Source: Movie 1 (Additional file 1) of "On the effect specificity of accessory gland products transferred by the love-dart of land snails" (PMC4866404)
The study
Land snails stab mates with a dart coated in gland mucus. The authors dissect female reproductive organs from the snail Cornu aspersum, keep them in saline, and add dart-gland extracts from its own and other species to compare the responses.

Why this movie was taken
It is an example webcam recording of one preparation with C. aspersum's own extract in the bath. The small dish holds 2 ml saline; pins line both sides of the diverticulum (the long tube receiving the spermatophore). Three black tape squares (about 2 mm² each) are tracking markers, on the diverticulum, copulatory canal and atrium; from the layout, probably the left, middle and right squares respectively. The bursa copulatrix (sperm-digesting organ) and its tract are also included; the separate brown round body is probably the bursa. Single view, no stain, printed clock or scale bar. Original length 10 min, sped up 16 times (about 0.64 s per frame, calculated; many frames are duplicates). Recording normally began 5 min after adding extract; whether the addition is shown is not stated.

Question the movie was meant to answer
What, if anything, do the organs and their markers do with extract in the bath, where, and when?

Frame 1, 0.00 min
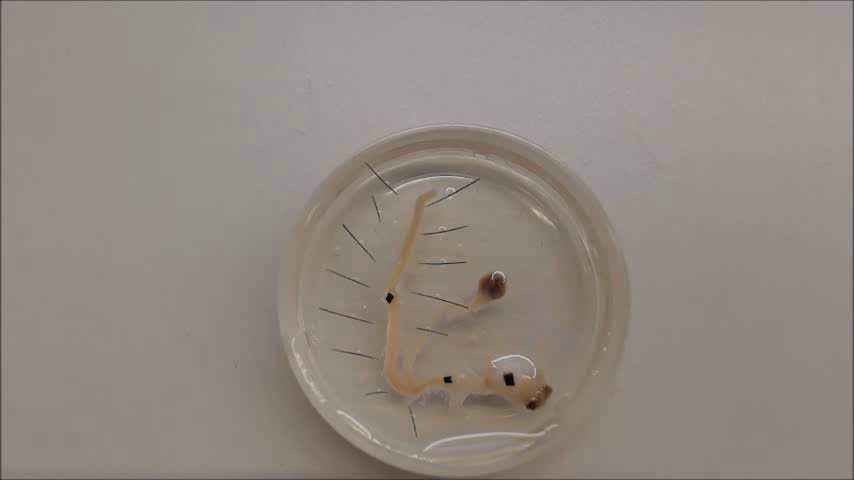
This is an isolated stretch of a snail's female tract, cut off from central nervous control but probably still able to contract through its own muscle and any local nerve cells. In a mating *Cornu aspersum*, the diverticulum receives the partner's spermatophore; sperm that escape can reach storage, while most are carried to the bursa copulatrix and digested. Earlier work on this species found that dart-gland mucus starts contractions of the diverticulum and sets off waves of contraction that close the entrance to the bursa, sparing more sperm (PMC5358325). The experiment asks whether extract in the bath makes this muscle contract, with the tape squares reporting how far each region is pulled.

At this moment the diverticulum lies extended between its pins, with a slight bend at its free tip, a slightly slimmer stretch just on the tip side of its square and a sharp turn toward the copulatory canal. The slim stretch could be a band of circular muscle holding tone or simply the tube's resting shape; one frame cannot tell. The canal leads to the broader atrium, ending in a dark, textured piece, probably skin around the genital opening. A thin, pale tract runs to the brown body, probably the bursa, coloured perhaps by digested contents. Extract may already be acting, so this is a positional reference, not necessarily an untreated baseline.

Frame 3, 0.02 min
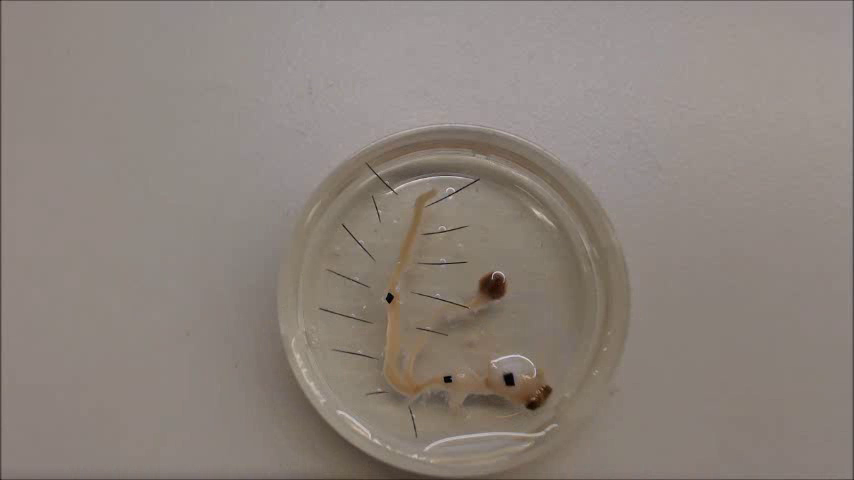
The muscle of the tract produces no detectable net shortening or bending over this second or so: all three tape squares keep their positions, and the diverticulum keeps its width, its bent tip and its turn into the canal. The apparent sharpening of tissue edges comes with a darker exposure, so I would not read it as a change in muscle tone.

This does not mean the extract is inactive. Smooth muscle in molluscan tubes usually contracts over seconds, and peristaltic waves can be separated by quiet periods, so a gap this short could fall between contractions. Weak squeezing that narrows the tube without pulling on a square could also go unseen.

The pale bursa tract is easier to follow here, running beside the base of the diverticulum to meet it near the bend. This is probably the junction where contraction of the canal could alter access to the bursa, but its lumen is not visible.

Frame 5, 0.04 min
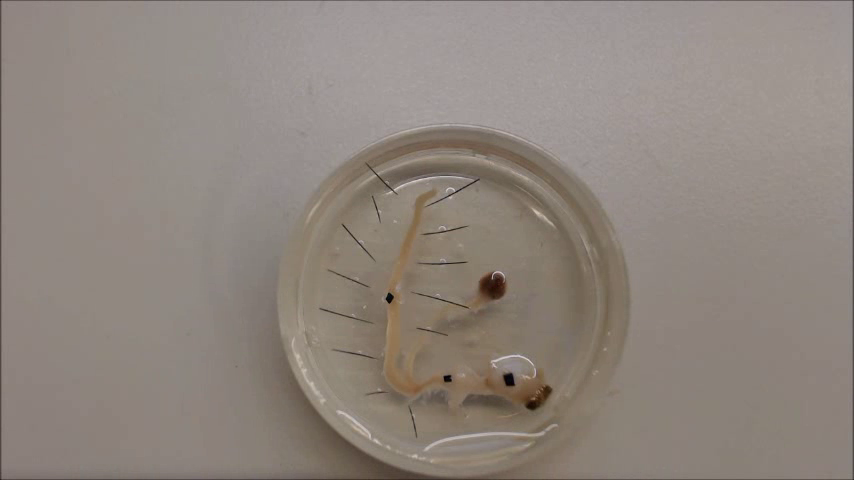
The copulatory canal may be starting to move: its square creeps toward the bursa side by roughly a tenth of its own width within about a second, while the diverticulum and atrium squares do not follow. Because only this marker shifts, drift of the dish or the saline is an unlikely cause; shortening of the canal's own muscle, or a pull from a neighbour, fits better. The step is close to the limit of what can be read, so by itself it is only a hint of activity.

The diverticulum stays mechanically quiet. The slimmer stretch just on the tip side of its square stays in place and does not travel, so it is not a visible peristaltic wave; a wave would show it moving along the tube or relaxing. The bursa and its tract also hold still. With only about two seconds covered, the diverticulum's stillness cannot separate a pause between contractions from no response to the extract.

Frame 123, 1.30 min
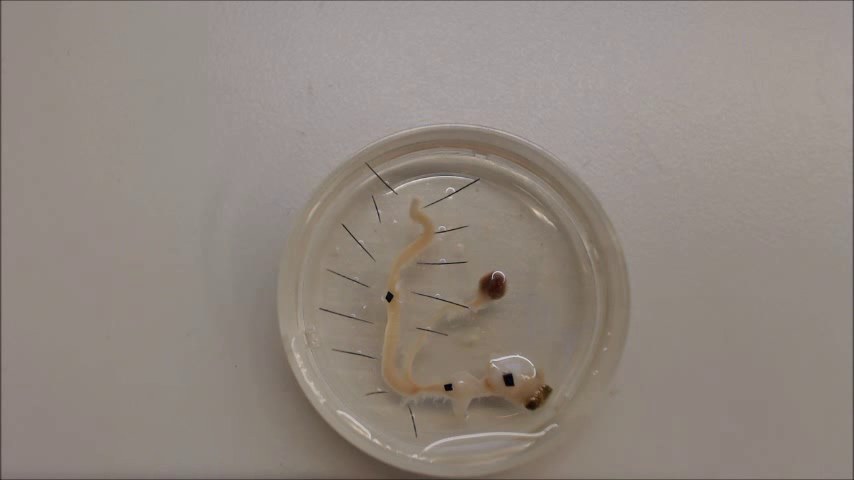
The isolated tract is now clearly active, and the copulatory canal moves first, in two opposite steps. By about 0.17 min it arches further, carrying its square toward the bursa side by about half a square-width. It then reverses and straightens, fastest between about 0.45 and 0.7 min, so that by about 0.77 min the square lies well over one square-width on the other side of its starting place; it then eases back slightly. A brief contraction followed by relaxation or by opposing muscle could do this, as could a pull from its neighbours. It fits the reported reshaping of the canal, but the bursa and its tract barely move, so closure of the bursa tract is not shown.

From about 0.7 min the free part of the diverticulum bends progressively into an S, and its tip retreats toward its square. The tube follows a winding path with little overall shortening, so longitudinal muscle is probably contracting more on one side than the other, on opposite sides at the two curves. No travelling constriction appears. The diverticulum and atrium squares hardly shift, so tracking them alone would miss this bending. Without a control, spontaneous contraction remains possible.

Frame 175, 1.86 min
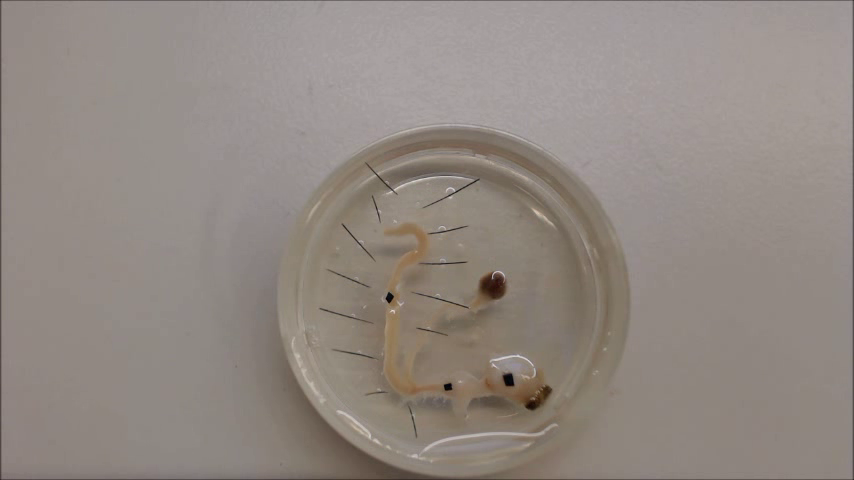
The free end of the diverticulum keeps bending, and its tip curls over into a hook. The tip turns away from the bursa and back toward its own square, most quickly until about 1.67 min and then more slowly, as if this contraction is nearing its limit. Lengthwise muscle on the inner side of the curve is probably shortening more than on the outer side, tightening the tip-end bend of the earlier S. The sharpest part of that bend also shifts toward the square by roughly one tube width, so the one-sided contraction probably spreads along the wall toward the canal. A clearer shadow beneath the tip suggests it is also lifting off the dish floor, so some apparent shortening may be foreshortening.

The tube looks slightly slimmer just on the canal side of its square by the end, with new glints beside it. This could be local circular contraction or the tube rising to the surface, and I see no narrowing travelling along it. All three squares, the straightened canal and the bursa stay essentially in place, so the activity is confined mainly to the diverticulum's free end, where the square records little of it.

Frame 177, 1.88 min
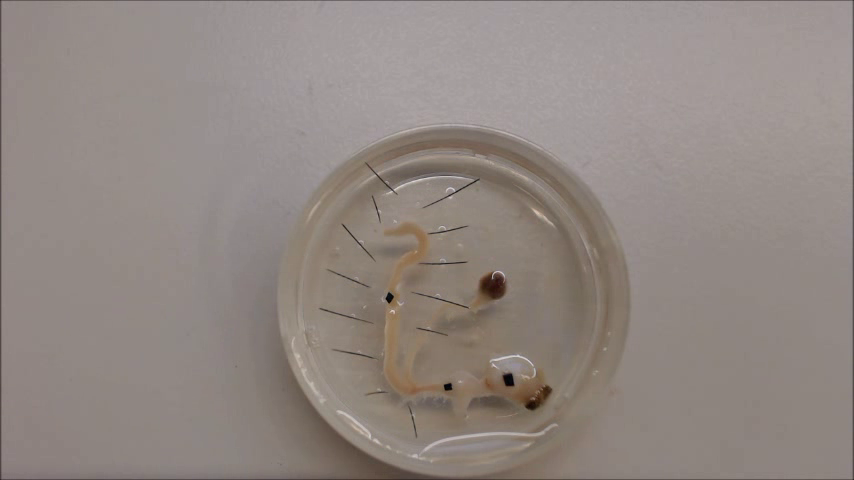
The diverticulum holds its hooked shape over this second or so, with no visible further curling and no relaxation. The tip, both curves of the free end and the slimmer stretch on the canal side of the square all stay where they were, and the canal, atrium, bursa and three squares are equally still. The only change is in lighting outside the dish, which says nothing about the tissue.

This fits the slowing seen after about 1.67 min, but a second is too short to tell a finished contraction from a very slow one. If the hook lasts, the muscle on its inner side is probably holding tone, although a slack tube resting against saline and pins could also keep a bend without active force. Later uncurling without an outside push would favour muscle relaxation. The slim stretch has not travelled, so there is still no visible peristaltic wave.

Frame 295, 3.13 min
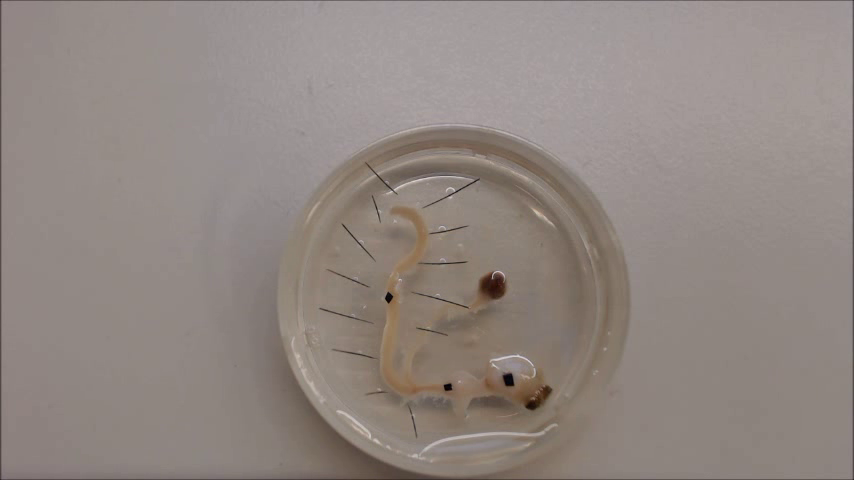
The diverticulum now uncurls its free end, so the hook was a reversible bend. Most of the opening falls between about 2.1 and 2.5 min, when the tip swings away from its square; the tube then settles into a wider arc. With no visible outside push, muscle on the inner side of the hook probably relaxed, perhaps helped by opposing muscle or elastic recoil. The shadow below the tip softens, so part of the change may be the tip sinking.

The diverticulum also shows the first candidate for peristalsis. A slim stretch with a glint beside it lies at the base of the curve near 2.1 min and shifts slowly toward the square by about two square-widths. This would be circular muscle contracting in sequence toward the canal, though a tube moving against the saline surface could shift the glint similarly. The canal-side stretch bows slightly outward, while the squares, canal and bursa barely move.

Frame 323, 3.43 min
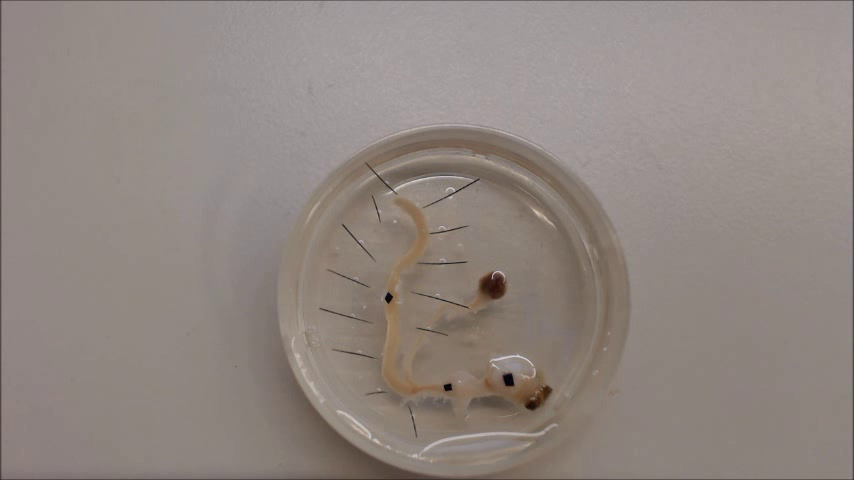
The diverticulum keeps opening the bend at its free end, so the relaxation that undid the hook is still under way. Its tip moves away from the diverticulum square by roughly one tube width over these 18 seconds, and the wide arc becomes a shallower S. Such a slow change fits a gradual loss of tone in the longitudinal muscle on the inner side of the arc, perhaps with elastic recoil or opposing muscle helping. Circular muscle squeezing could also lengthen the tube, but the free end shows no obvious thinning.

The slim stretch and its glints now lie closer to the tip side of the square. That continues the slow shift toward the canal and slightly strengthens the case for a peristaltic constriction, although the changing curve could still move the glints.

The canal side of the diverticulum also becomes active. From about 3.3 min it loses its outward bow and sways toward the bursa side by about a quarter of a tube width, probably through lengthwise muscle shortening on that side. This stretch is moving while the free end relaxes, so the two are not simply doing the same thing. All three squares, the canal, atrium and bursa stay essentially still, so both movements go largely unrecorded by the markers.

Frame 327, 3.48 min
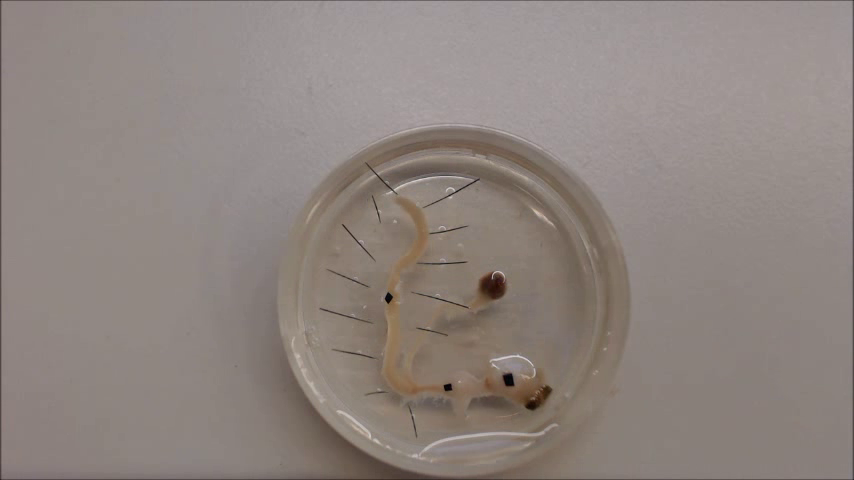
The diverticulum is probably still slowly relaxing its free-end bend. Over these three seconds its tip creeps by only a small fraction of a tube width, in the same direction as before, and the shallow S is otherwise unchanged. A shift this small is close to the limit of what can be read here, but it fits the pace of the preceding 18 seconds, so I take it as the same gradual loss of longitudinal tone rather than a new contraction.

The tip now lies almost against the end of the nearest pin. If it stops there, contact with the pin could be the reason instead of the muscle reaching its resting length.

The canal side of the diverticulum edges a little further toward the bursa side, continuing the sway that began about ten seconds earlier, so that stretch is probably still contracting on one side. The slim stretch and glints on the tip side of the square do not advance, so this interval adds no support for a travelling constriction, though a slow wave might not show in three seconds. The canal, atrium, bursa and all three squares stay still.

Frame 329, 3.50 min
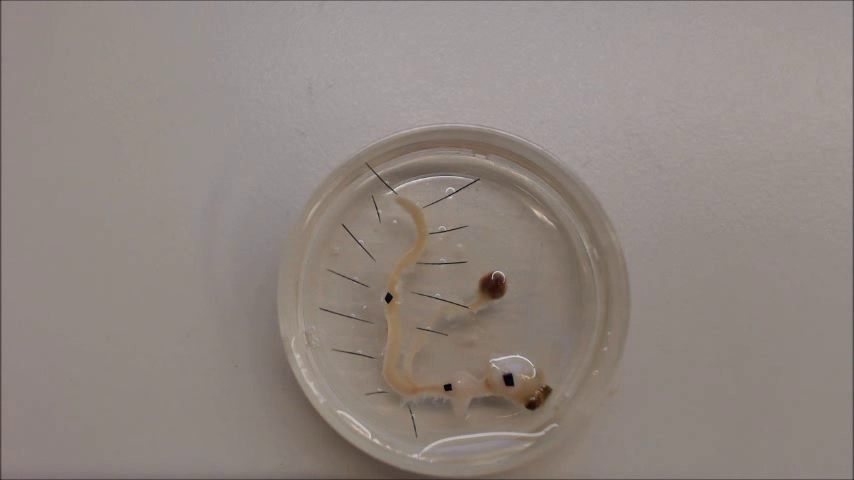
The diverticulum shows no visible movement over this second or so: its shallow S, its tip beside the nearest pin and the slim stretch on the tip side of its square all keep their places. The canal, atrium, bursa and all three squares are equally still, and the only change is a shift of shadow outside the dish.

This does not show that the relaxation has ended. At the creep seen in the previous three seconds, the tip would move too little in one second to detect. Nor can it separate muscle that has reached its resting length from a tip held by the pin. It does argue against any fast twitch or sudden recoil at this moment, in keeping with the slow, tonic behaviour of the diverticulum's muscle so far.

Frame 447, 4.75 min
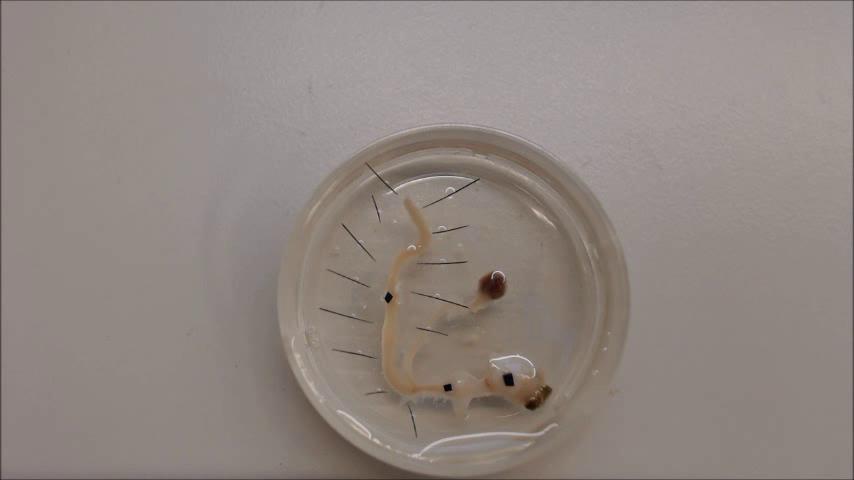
The diverticulum stops relaxing and starts a second round of bending, and this time the bend travels farther. By about 3.9 to 4.1 min the shallow curve has sharpened into an elbow close to the tip, while the tube between elbow and square straightens. From then to 4.75 min the elbow moves steadily toward the square, by a little over two tube widths, and the S tightens behind the square-side curve. One-sided longitudinal contraction passing along the wall toward the canal would do this. It is directional activity, but still not a travelling constriction.

Before that, the canal side of the diverticulum completes a bend of its own. It sways toward the bursa side by about half a tube width at 3.6 to 3.7 min and then straightens, first next to the square and about 15 seconds later near the turn into the canal. Release thus travels toward the canal, as expected if one-sided contraction moves along the wall, and it ends just as the tip begins its new elbow.

The tip ends slightly farther from the nearest pin, so that pin was not fixing it. A glint appears abruptly at the new inner curve, far from the old ones beside the square, so glints probably mark tissue meeting the surface; my earlier peristalsis reading is therefore weaker. All three squares and the bursa stay put.

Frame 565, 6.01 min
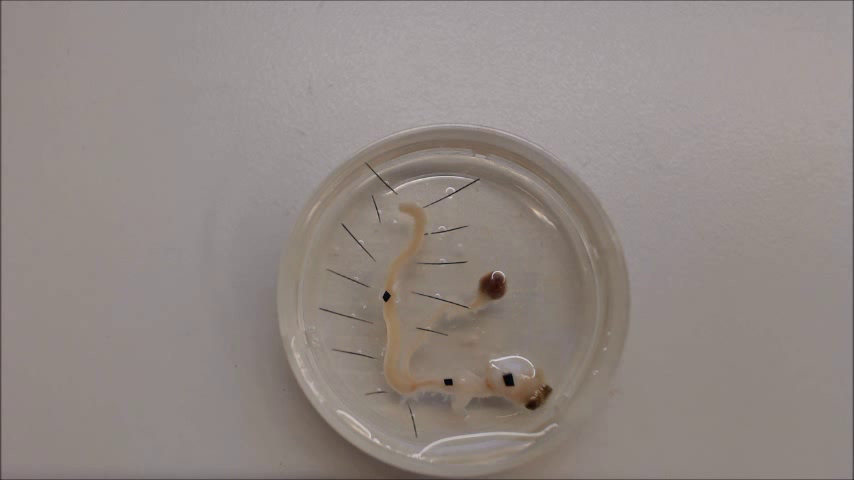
The diverticulum finishes its second travelling bend and begins a third cycle at the tip. Until about 5.1 min the elbow sharpens but now gains little ground, while the opposite curve nearer the square slides on toward the square by somewhat less than a tube width. Both then soften, and between about 5.8 and 6.0 min the square-side curve largely straightens while the tip hooks toward the facing pins. One-sided longitudinal muscle is probably relaxing near the square as a new contraction starts distally, so bending recurs from the tip.

The tube also slims between elbow and square near 5.0 to 5.2 min, but evens out by 5.4 min as the glints vanish, so brief circular squeezing and tissue leaving the surface both remain possible.

From about 5.4 min the canal side of the diverticulum again sways toward the bursa side by about half a tube width, and by 6.0 min the part near the square is already straightening. During this second sway the canal jerks: at about 5.6 min its square jumps by a third of its width within two to three seconds, reaches nearly one full width toward the bursa side by 5.8 min, then wavers and begins to return. The canal also looks thinner and paler from about 5.4 min, so its own muscle is probably contracting, although lifting or a pull from the diverticulum could contribute. The atrium and bursa stay still, and closure of the bursa tract is still not shown.

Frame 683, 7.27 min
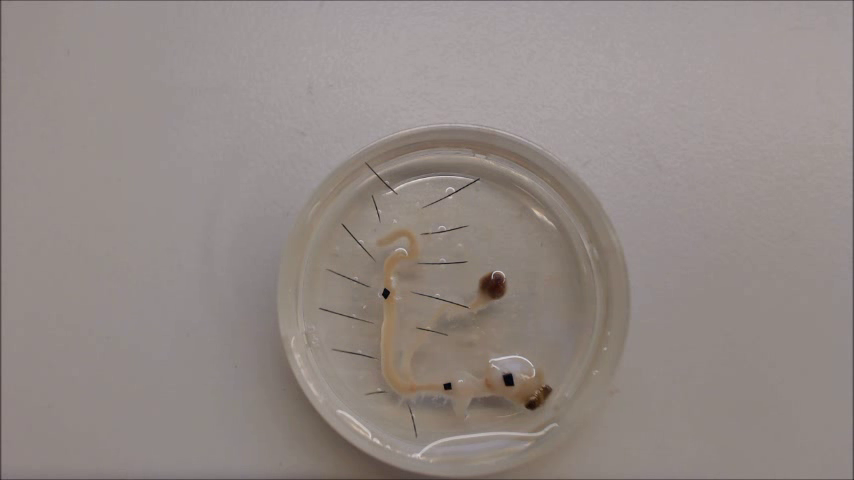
The diverticulum carries its third bending cycle through from the tip. The hook sharpens into an elbow by about 6.2 min, and by 6.6 min the tip has folded back against the tube. After about 6.9 min the tip swings open again, while a bend remains nearer the square. The unfolded tube is about as long as before it folded, so one-sided longitudinal contraction is probably passing toward the canal, with the wall near the tip relaxing behind it. A large glint in the opening fold suggests contact with the saline surface, so surface tension may help part it. The free end looks slimmer by 7.27 min, but no narrowing visibly travels.

The canal square returns by nearly half its width away from the bursa side by 6.23 min and settles a little further afterwards, so most of this canal movement is reversible. The canal looks thinnest at about 6.1 to 6.2 min and then partly fills out, which fits its own muscle contracting and letting go. The sway on the diverticulum's canal side dies out meanwhile, last near the turn into the canal, so its release again runs toward the canal. The diverticulum square shifts tipward by less than half its width at the end; the atrium and bursa stay still.

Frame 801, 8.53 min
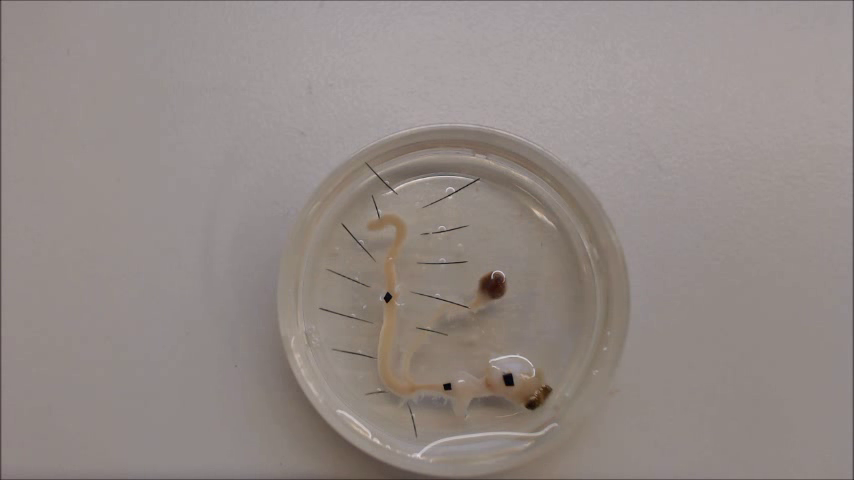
The diverticulum ends its third bending cycle as the curve nearest its square lets go, quickly at first and then slowly. By 7.48 min that curve has opened into a nearly straight slant and its large glint has gone; over the next minute the stretch swings more upright, carrying the tip farther from the square. One-sided longitudinal muscle there is probably losing tone, although release from the saline surface could explain the fast opening.

The bend nearer the tip persists, so relaxation is regional. By 8.53 min the tip dips back toward the square, perhaps starting a fourth cycle, but the turn is small.

From about 7.9 min the tube looks slimmer between the square and the bend. This could be circular contraction, but no narrowing clearly travels.

The diverticulum square shifts up to half its width toward the canal, undoing its earlier tipward shift, while the canal side develops a slight bow. The canal and atrium squares and the bursa stay still.

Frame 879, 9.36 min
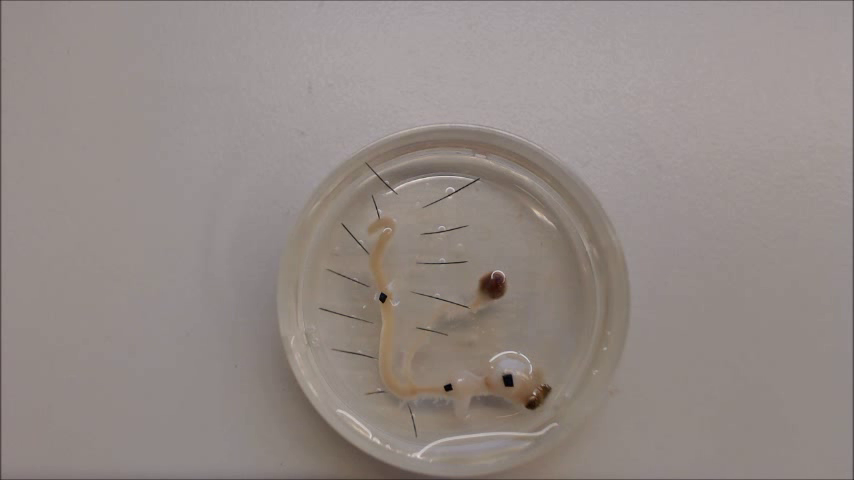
The diverticulum commits to a fourth bending cycle, so the small dip of the tip at 8.53 min was its start. Its tip tightens first, into a compact hook by about 8.9 min. From about 9.1 min the stretch between hook and square bows away from the bursa, by roughly a tube width, forming an S. Longitudinal muscle probably shortens on one side at the tip, then on the opposite side nearer the square. That order fits activity spreading toward the canal, though the hook itself barely advances. A glint in the hook suggests surface contact, which could help shape the fold.

The diverticulum square now shifts sideways, by about two-thirds of its width away from the bursa, while the canal side loses its bow. The marker is therefore reporting bending at its own position. The canal joins in: its square drifts slightly toward the bursa side by about 8.85 min, then from about 9.2 min moves the opposite way by roughly a third of its width, just after the diverticulum square starts to shift, so the two organs are probably mechanically linked. The atrium square steps by less than a tenth of its width at about 8.6 to 8.9 min as the liquid edge around it rounds up, probably wetting rather than muscle. The bursa stays still, and no narrowing travels. Repeated cycles suggest rhythmic muscle activity, but cannot show that extract caused it.

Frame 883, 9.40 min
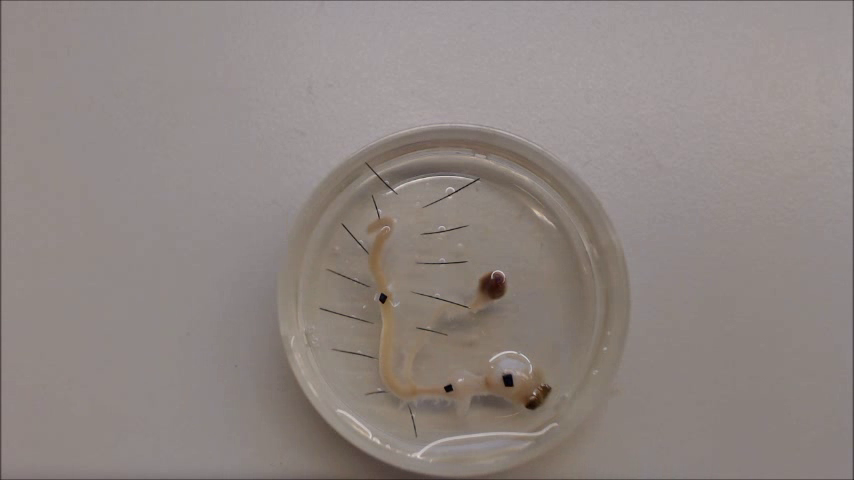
The diverticulum keeps the overall shape of its fourth-cycle S over these two to three seconds, with no release of the compact tip hook or the outward bow. Muscle on the inner side of each curve is probably still holding tone, and surface contact at the hook could help keep its shape.

The tract is not fully at rest, however. The copulatory canal square continues away from the bursa side by roughly a tenth of its width, the diverticulum square slides toward the canal by about as much, and the bow shifts very slightly. The two markers move in the same direction together, so the diverticulum is probably being pulled or pushed toward the canal as a unit, though contraction of the canal itself could also draw on both. These are small steps, but they carry on the movement of the preceding seconds.

The bursa tract's fainter outline follows the image softening rather than showing that it has closed. The atrium and bursa stay put.

